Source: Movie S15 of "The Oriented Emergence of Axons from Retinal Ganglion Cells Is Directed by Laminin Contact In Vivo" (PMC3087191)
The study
The authors ask what sets the site where the axon emerges from zebrafish retinal ganglion cells (RGCs). They image these neurons over time in culture and in living embryos, and test the role of the extracellular matrix protein Laminin 1 (Lam1).

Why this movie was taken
It is a culture test of substrate contact. RGCs were dissociated from ath5:GAP-RFP transgenic embryos injected with Kif5c560-YFP RNA at the one-cell stage, and plated on coverslips coated with poly-L-lysine carrying islands of Lam1. Magenta shows both the RGC (GAP-RFP) and the Lam1 island, which is stained with Texas red dextran. Green is Kif5c560-YFP, a constitutively active Kinesin 1 motor domain used as an early marker of axonal microtubules; strong overlap with magenta looks white. In the first frame a white line marks the border, with labels for Lam1 (left) and poly-L-lysine (right). Single panel; the printed clock (hr:min:s.ms) runs from 0 to about 22 h over 45 frames, about 30 min apart. No scale bar is visible in the frames supplied.

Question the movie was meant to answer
How do the neurites and the Kif5c560-YFP signal of an RGC on a border between two substrates behave over time, and is there any relation to the substrate?

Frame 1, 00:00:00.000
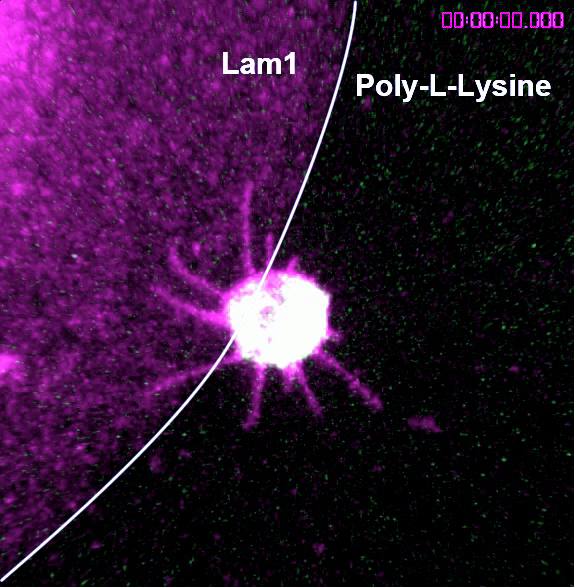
This retinal ganglion cell, taken from its neuroepithelium, has to choose which of several neurites becomes its single axon. In the embryo the axon emerges basally, facing the laminin-rich basal lamina at the inner retinal surface. Here the culture offers a simplified version of that asymmetry. Lam1 can engage receptors such as integrins, whereas poly-L-lysine holds the cell mainly by charge, so one neuron can compare a signalling contact with mere adhesion. GAP-RFP outlines the membrane. Kif5c560-YFP, a motor domain that walks toward microtubule plus ends without needing cargo, reports where microtubules support kinesin-1 traffic. In other cultured neurons it concentrates in the future axon, often before that neurite looks different.

At this moment the neuron is multipolar and shows no chosen axon. Its soma straddles the border, lying mostly on poly-L-lysine, and thin neurites radiate onto both substrates, so neither substrate is required for neurites to form. Those reaching Lam1 include some of the longest, but none clearly dominates. Kif5c560-YFP fills the soma, and the neurites show essentially membrane label alone, with no motor detectable at any tip. The soma is saturated, so any polarity of the motor inside it may be hidden. The test is whether the motor later favours neurites touching Lam1.

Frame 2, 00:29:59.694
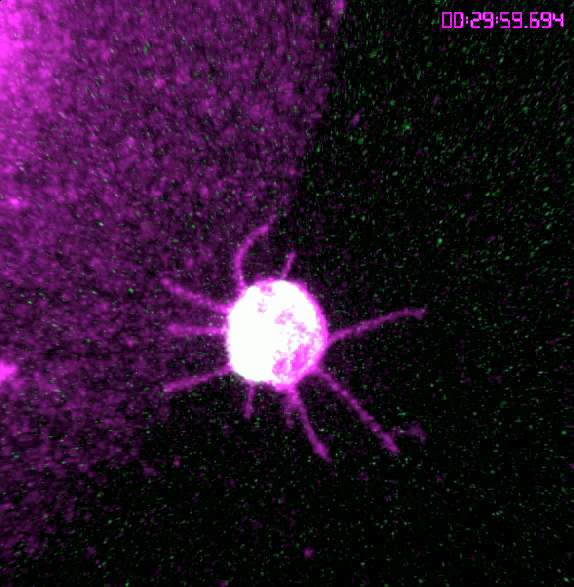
The neuron is still exploring: its neurites extend and retract independently, and early growth does not favour Lam1. The largest gain is on poly-L-lysine, where a mere stub has become a neurite about one soma diameter long in 30 minutes. Two neighbours there have also lengthened, while another nearby has shortened. The Lam1 neurites hold or lose length, and one has bent toward the border, so the longest processes now lie off laminin. Probably actin-driven protrusion and tip adhesion are setting these lengths, with no neurite yet stabilised by microtubules as an axon.

Kif5c560-YFP supports that reading, because no motor is detectable in any neurite, including the new long one. Within the soma, the most saturated signal now occupies the Lam1-facing side, whereas the opposite edge shows more membrane label; earlier the weaker patches lay nearer Lam1. This could be an early reorientation of motor or microtubules, but soma rotation, focus or clipping could produce it too.

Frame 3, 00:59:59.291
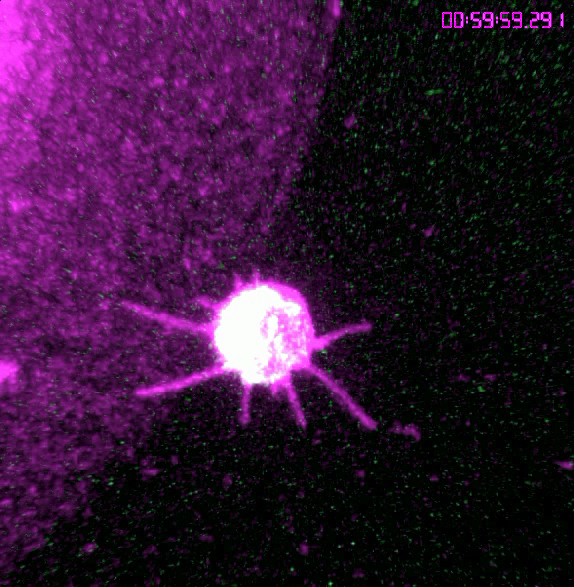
The neuron has reversed its early bias: growth now favours Lam1, and the poly-L-lysine neurites are mostly pulling back. The process that shot out over poly-L-lysine has lost nearly half its length, and its two longer neighbours have also shortened, one only slightly, so that its tip stops just short of a membrane fragment that has lain on the poly-L-lysine since the start. The earlier gain was therefore transient. Lam1 contact does not protect every neurite, though: two reach farther onto it, while the one that bent toward the border and another have collapsed to stubs.

The soma has shifted slightly toward Lam1, by about a tenth of its diameter relative to the substrate, consistent with stronger traction through laminin receptors, although losing opposing pull would do the same. No Kif5c560-YFP is detectable in any neurite, so no axon is marked yet. The soma's strongest signal still faces Lam1, making random flicker less likely, but soma rotation and clipping remain possible.

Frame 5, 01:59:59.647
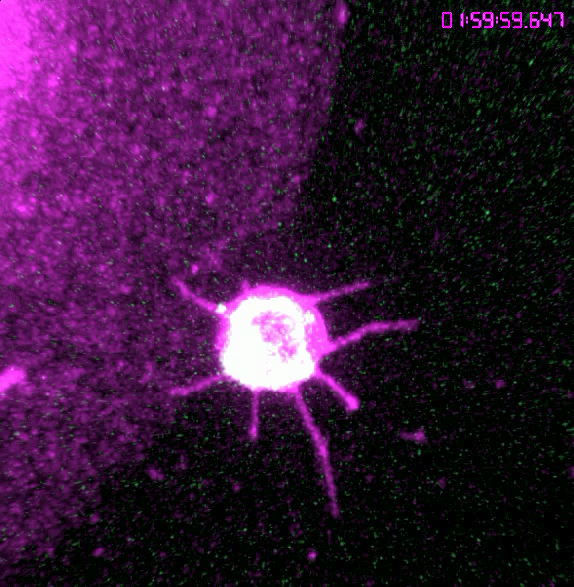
The neuron is still sampling both substrates, and the Lam1 advantage proved brief. Over the first half hour it put out extra neurites onto Lam1. By two hours most of these are gone, and the two clearly remaining there are roughly half as long as the longest Lam1 neurites an hour ago. On poly-L-lysine, one neurite has more than doubled to exceed a soma diameter, with most of its growth in the second half hour, another has lengthened, and one has shortened to a thick-tipped stump. Length alone is therefore still a poor predictor of axon fate.

The longest neurite carries no detectable Kif5c560-YFP, so probably it lacks the microtubule support that marks an axon. A bright motor spot now sits at the base of a Lam1 neurite; it could be motor entering along microtubules, but one spot could equally be an aggregate. The soma's Lam1-facing bias did not persist, so I now give that earlier polarity little weight. The soma itself has not moved relative to the substrate.

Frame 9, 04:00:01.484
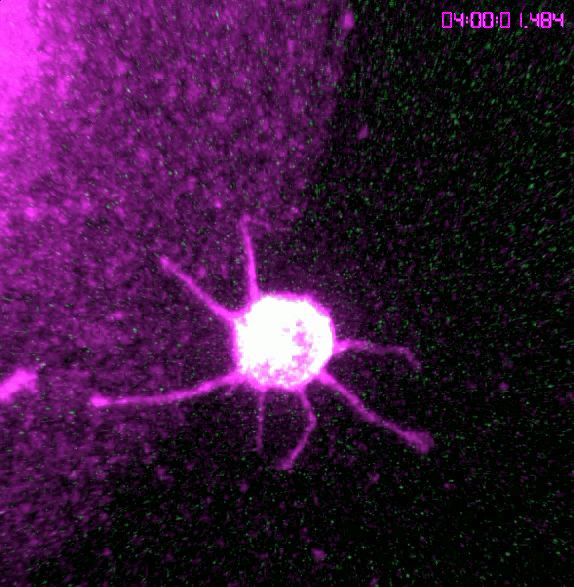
The neuron is still multipolar, but one Lam1 neurite is now holding its length. It more than doubled in a single burst between about 2.5 and 3 hours, then kept that length for an hour with a swollen tip, making it the longest process at about 1.5 soma diameters. Laminin adhesion may be stabilising it. Another Lam1 neurite reached a similar length and then partly retracted, so contact alone does not guarantee persistence. On poly-L-lysine, a neurite that reached about 1.2 soma diameters at 3 h had lost more than a third of that half an hour later, and the former leader has shortened and bent. The thick-tipped stump, however, has regrown to the membrane fragment lying on that side, so this substrate also supports sustained outgrowth.

No Kif5c560-YFP is detectable in any neurite, including the two longest. The motor spot at a Lam1 neurite's base has gone without visible entry, which favours a transient cluster. The motor-poor patch in the soma faced Lam1 at 3 h, but half an hour later lay low in the soma and is now mainly on the poly-L-lysine side. It may be the nucleus turning, so it does not report axon choice.

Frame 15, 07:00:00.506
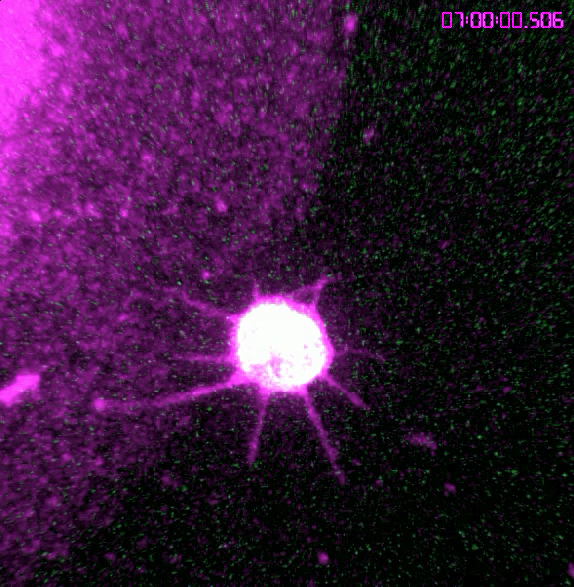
The neuron remains multipolar, but persistence now separates one neurite from the rest. The long Lam1 neurite has kept its swollen tip anchored at the same site for about four hours, at roughly 1.5 soma diameters, though its shaft now looks thinner. Meanwhile the poly-L-lysine neurites repeatedly collapse and regrow: one withdrew from the membrane fragment, regrew to it within half an hour, then withdrew again. Laminin adhesion may explain the steadiness, but another Lam1 neurite branched, collapsed, partly regrew and collapsed again, so contact is not sufficient. A stable tip that does not advance suggests anchorage rather than axon growth.

No Kif5c560-YFP is detectable in any neurite, including the stable one, so it is not yet marked as an axon. The soma's motor-poor patch often reappears on the poly-L-lysine side, then shifts or disappears, perhaps reflecting nuclear position or motor polarity, but saturation prevents a firm reading.

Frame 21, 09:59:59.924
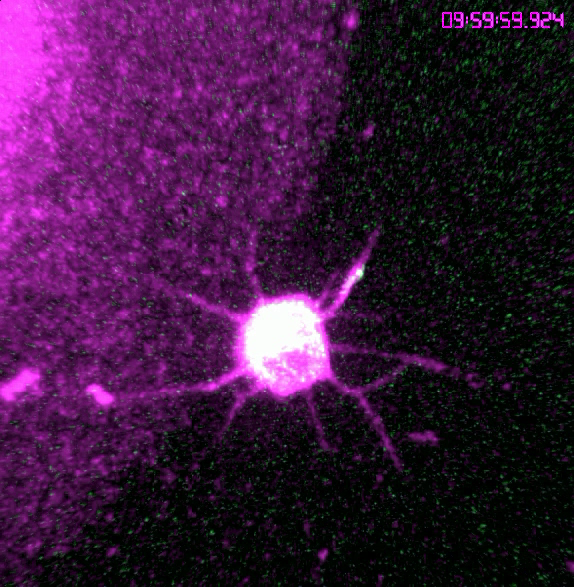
Kinesin-1 has entered a neurite for the first time, and that neurite lies on poly-L-lysine, with the motor nearly a soma diameter from the Lam1 edge. Kif5c560-YFP now runs along a short, thick process with its brightest point near the far end, where none was detectable half an hour earlier. An active motor could cover that distance in minutes, so something probably opened this neurite to it. In hippocampal neurons the short neurites already hold plus-end-out microtubules (PMC4893161), and it is backward flow of the whole microtubule network that keeps kinesin-1 out of most of them (PMC9635826). A local pause in such flow could have let the motor in here, as could new tracks; the movie shows neither. There too the motor visits several neurites before settling in one, so a single appearance does not yet mark the axon, and Lam1 contact at the neurite is evidently not required for entry.

Length does not predict entry. The long Lam1 neurite stays anchored at about the same reach, its tip now enlarged, yet shows no motor. Another Lam1 neurite grew, collapsed and regrew, while a poly-L-lysine neurite now matches the anchored one in length. The motor-poor patch moved across the soma and back, which fits shifting internal contents, perhaps the nucleus, better than fixed polarity.

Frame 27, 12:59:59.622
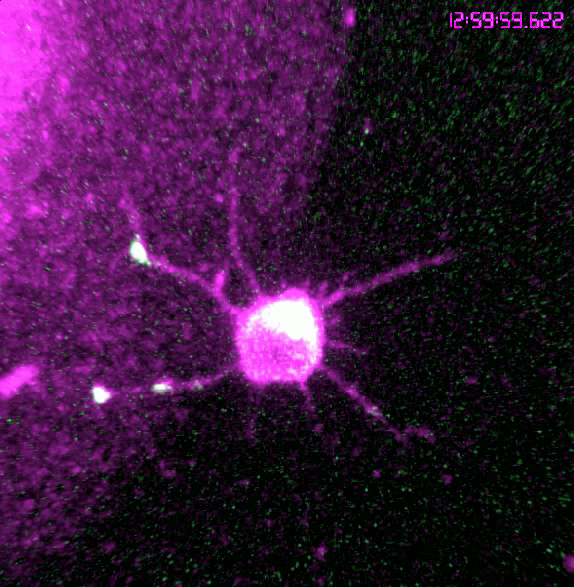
Kinesin-1 is now visiting neurites in turn, and the visits have shifted toward Lam1 without settling. The poly-L-lysine neurite lost nearly all its motor within half an hour, leaving a weak streak. After about an hour and a half with no strong signal in any neurite, Kif5c560-YFP entered a Lam1 neurite at 12 h and filled its distal shaft by 12.5 h. By 13 h that neurite was thin and empty, while a neighbouring Lam1 neurite carried a bright swelling. In hippocampal neurons such visits end when the microtubule network flows back toward the soma and carries kinesin-1 out (PMC9635826); similar flow reversals may be at work here, though microtubules are not visible.

The long Lam1 neurite gained motor near its base, then along its shaft and in its swollen tip, consistent with outward delivery. Its steady anchorage had meanwhile broken: around 11 h its shaft withdrew, apparently leaving the swelling behind, then regrew to it.

Poly-L-lysine is not excluded: one neurite there has weak motor, and another is long but empty. The soma's brightest region turns independently of these entries. The soma's motor signal has also dropped to a little over half its level at 10 h, more than the neurites hold, so some motor may be lost or bleached as well as exported, although saturation makes the true balance uncertain.

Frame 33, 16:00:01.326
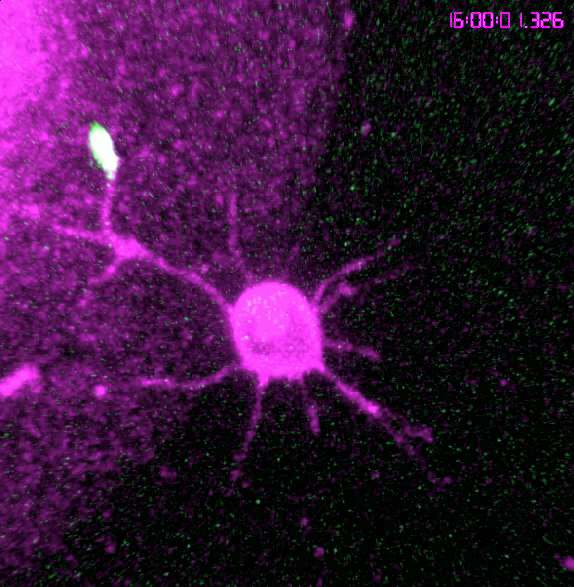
Kinesin-1 has now almost emptied from the soma and gathered in a single Lam1 neurite, the strongest sign so far of axon choice. The final step was abrupt: by 14 h the earlier neurite signals had cleared, and the soma, though dimmer than in earlier hours, still held nearly all the visible motor until 14.5 h. Over the next hour it lost more than nine-tenths of that signal. At 15 h the motor remaining in the soma lay mainly toward Lam1, and Kif5c560-YFP was in two Lam1 neurites, with only a small spot in a poly-L-lysine one. By 15.5 h it filled a branch point and branch of one Lam1 neurite, while the anchored neurite's swelling kept a last patch. Now it is packed into that branch's swollen end, and the branch point has cleared. The leading edge of the motor has moved outward by about a third of a soma diameter, although the thin process seen ahead of it at 15.5 h is no longer visible.

Appearance of motor in the neurite as the soma empties fits outward transport better than bleaching alone. The neurite holds less signal than the soma lost, but it is saturated, so whether some motor was also lost is unclear. That neurite is now the longest, nearly three soma diameters. The formerly anchored Lam1 neurite lost its motor and withdrew from its swelling, so laminin contact may favour but does not guarantee selection. Poly-L-lysine neurites persist without detectable motor. Whether the choice holds remains to be seen.

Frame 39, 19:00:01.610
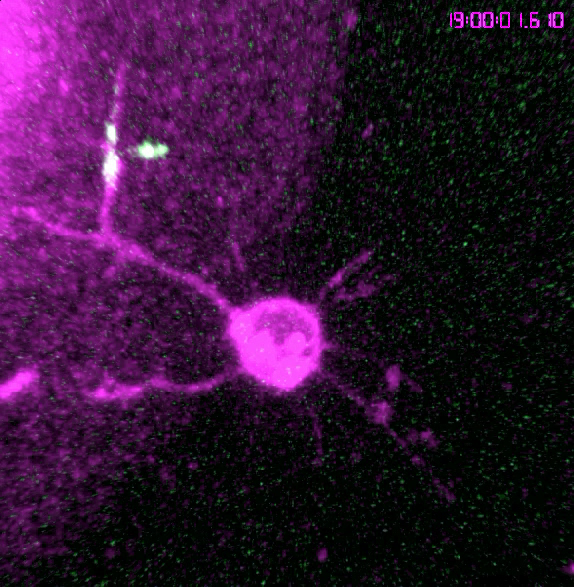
The neuron has kept its choice of neurite but not of branch. All the kinesin-1 in view stays within the same branched Lam1 neurite and the soma is still depleted, so the selection has held for about three hours.

Within that neurite the motor keeps being reallocated. At 16.5 h it had fallen back to the branch point and entered a second branch, leaving only a thin strand ahead; another long, thin branch without motor reached across to the neighbouring Lam1 neurite. Kinesin-1 cannot simply walk backward. In hippocampal neurons its exit accompanies backward flow of the microtubule network (PMC9635826), and such flow, withdrawal of the swollen tip, or release and recapture could all explain the return. By 17 h both branch tips carried motor. The second branch's motor then moved out to the edge of the view by 17.5 h, so its fate is unknown. By 18 h the first branch had extended again, bringing the neurite to roughly four soma diameters. Its tip has since slipped back by a few tenths of a soma diameter. The motor now sits in patches behind a thin tip and in a short new side branch, as net growth pauses.

Another Lam1 neurite has lengthened without motor, while the main poly-L-lysine process has become thin and beaded. Lam1 contact may favour outgrowth but does not by itself confer axon identity.

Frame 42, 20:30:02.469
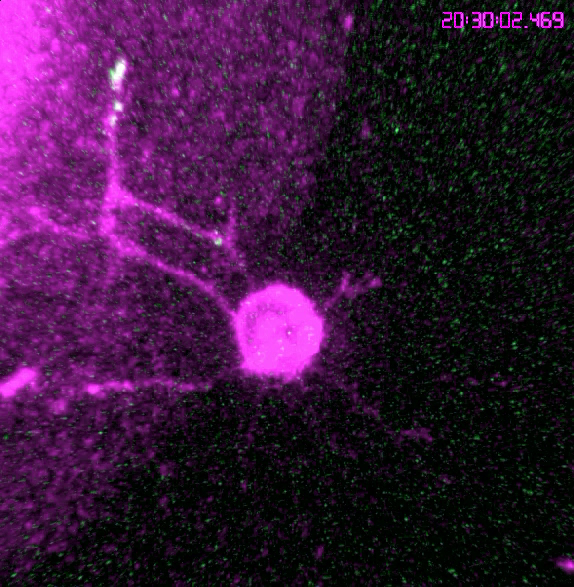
The neuron keeps its axon-like choice while redistributing kinesin-1 among that neurite's tips. By 19.5 h the motor-bearing side branch had gone and the patches had gathered into one stretch of distal shaft. By 20 h the tip had advanced by about a third of a soma diameter with motor close behind it, consistent with delivery along plus-end-out microtubules. By 20.5 h the tip had given up nearly all of that gain, and its remaining Kif5c560-YFP was smaller and broken into patches.

Over that last half hour the shaft sent out a new branch more than a soma diameter long, heading back toward the soma to a neighbouring Lam1 neurite, with a motor spot at its tip. Microtubules probably entered it quickly. The spot is far too small to account for the dimming of the main shaft: the visible motor in the whole neurite has fallen to well under half its 19 h level, so spreading below detection, bleaching or loss of the motor probably contributes.

Neurites without detectable motor behave differently from one another rather than by substrate. The Lam1 neighbour lengthened by 19.5 h, then collapsed; the formerly anchored Lam1 neurite persists; and the main poly-L-lysine process thickened, then thinned to faint remnants. Neither Lam1 contact nor absence of motor by itself decides whether a neurite lasts.

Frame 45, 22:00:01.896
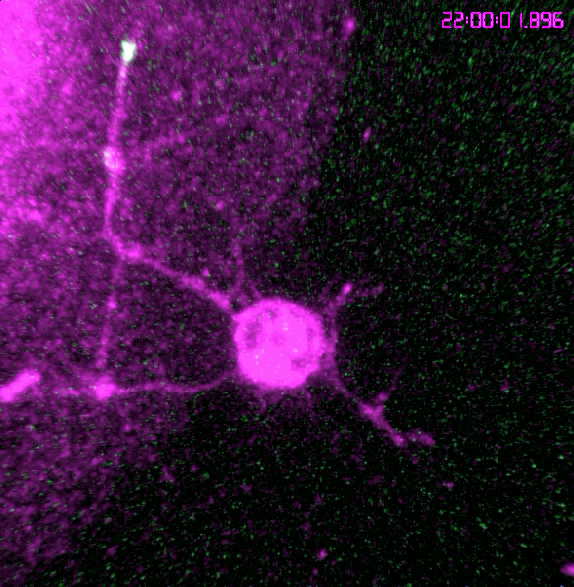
The neuron ends the movie with kinesin-1 still committed to the same Lam1 neurite, which behaves like a young axon whose tip is not yet steady. At 21 h Kif5c560-YFP had left the tip and spread weakly along the distal shaft, perhaps as microtubules flowed back or motor was released. By 21.5 h it had packed back into the tip, which advanced about 0.4 soma diameter. By 22 h the tip had lost about two-fifths of that gain but kept its motor, with a second patch mid-shaft. This recovery argues against bleaching as the main cause of the dimming at 21 h, although the visible motor still ends at about a third of its 19 h level, so some slow loss or bleaching is likely.

The returning branch lost its motor by 21 h and was gone by 21.5 h, so a brief motor visit did not secure it. A thin branch without detectable motor now links the axon's bend to another Lam1 neurite, much as one reached toward it at 16.5 h.

The main poly-L-lysine process has regrown and branched without detectable motor, so lacking motor does not doom a neurite. In this one cell, Lam1 contact accompanied lasting motor accumulation, but was needed neither for outgrowth nor for transient motor entry.

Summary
A multipolar retinal ganglion cell becomes polarised when one neurite holds on to kinesin-1, as the Kif5c560-YFP motor reports. From 0 to 9.5 h the neuron extended and retracted neurites on both substrates, with no detectable motor entry into any of them. One Lam1 neurite kept its tip anchored for hours without motor, so length and adhesion did not mark an axon. At 10 h motor entered a poly-L-lysine neurite, then nearly all left within half an hour. From 12 to 13.5 h it visited several neurites, mostly on Lam1, while the soma's visible motor declined. Between 14.5 and 15.5 h the soma lost more than nine-tenths of what remained, and by 16 h the motor was gathered near the tip of one branched Lam1 neurite. That neurite kept motor to 22 h and grew to about four soma diameters, while motor moved among its branches, its tip advanced and slipped back, and its signal slowly weakened. In hippocampal neurons, axon choice goes with an easing of the backward microtubule flow that keeps kinesin-1 out (PMC9635826). Something similar may have sustained this choice; the movie does not show microtubules.

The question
Neurites formed, grew and retracted on both substrates throughout. The motor was confined to the soma, visited neurites transiently, then accumulated lastingly in one Lam1 neurite. Poly-L-lysine allowed brief entry (10 h, and weakly at 13 and 15 h), and other Lam1 neurites never kept motor, so Lam1 contact at the neurite was neither necessary for entry nor sufficient for selection. The relation is with persistence: the only lasting accumulation, from 15.5–16 h to 22 h, was on Lam1. The movie answers the behavioural question clearly but the substrate question only partly, because this is one cell. In Movie S1 of the same study, an RGC with no marked border also passes motor among several neurites from about 7.5 h, empties its soma and settles at about 16 h or soon after. A border is thus not needed for the sequence or its rough timing; Lam1 might instead bias which neurite wins. In the bead-contact movie (S13), motor fills a neurite touching Lam1 beads, leaves, then returns, which fits such a bias but not an immediate lock. The key frames are 0, 10, 12–13, 14.5–16 and 22 h.

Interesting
First, the soma's motor fell in two phases: a slow decline to about half by 13 h, then near-complete emptying within an hour. The second phase could be a switch-like opening of one neurite. I am fairly sure of the redistribution, less of its cause or of how much motor was simply lost, because both soma and tip are saturated. Unsaturated imaging with EB3 comets or a microtubule marker would test it.

Second, motor repeatedly left the axon tip and returned (16–17 h, 20–21.5 h), although kinesin-1 cannot walk backward. Backward microtubule flow, which accompanies kinesin-1 exit in hippocampal neurites (PMC9635826), or release and recapture could explain this. The movement is clear, the mechanism is a guess; photoactivated motor with photoactivated tubulin would separate them.

Third, neurites return to particular spots: a swelling on Lam1, which a branch from the axon also approaches at 16.5 h and 22 h, and a membrane fragment on poly-L-lysine that was already present at 0 h. Such remnants may be adhesive footholds, but I am unsure. Laser removal, or comparing return rates with matched bare sites, would test this.

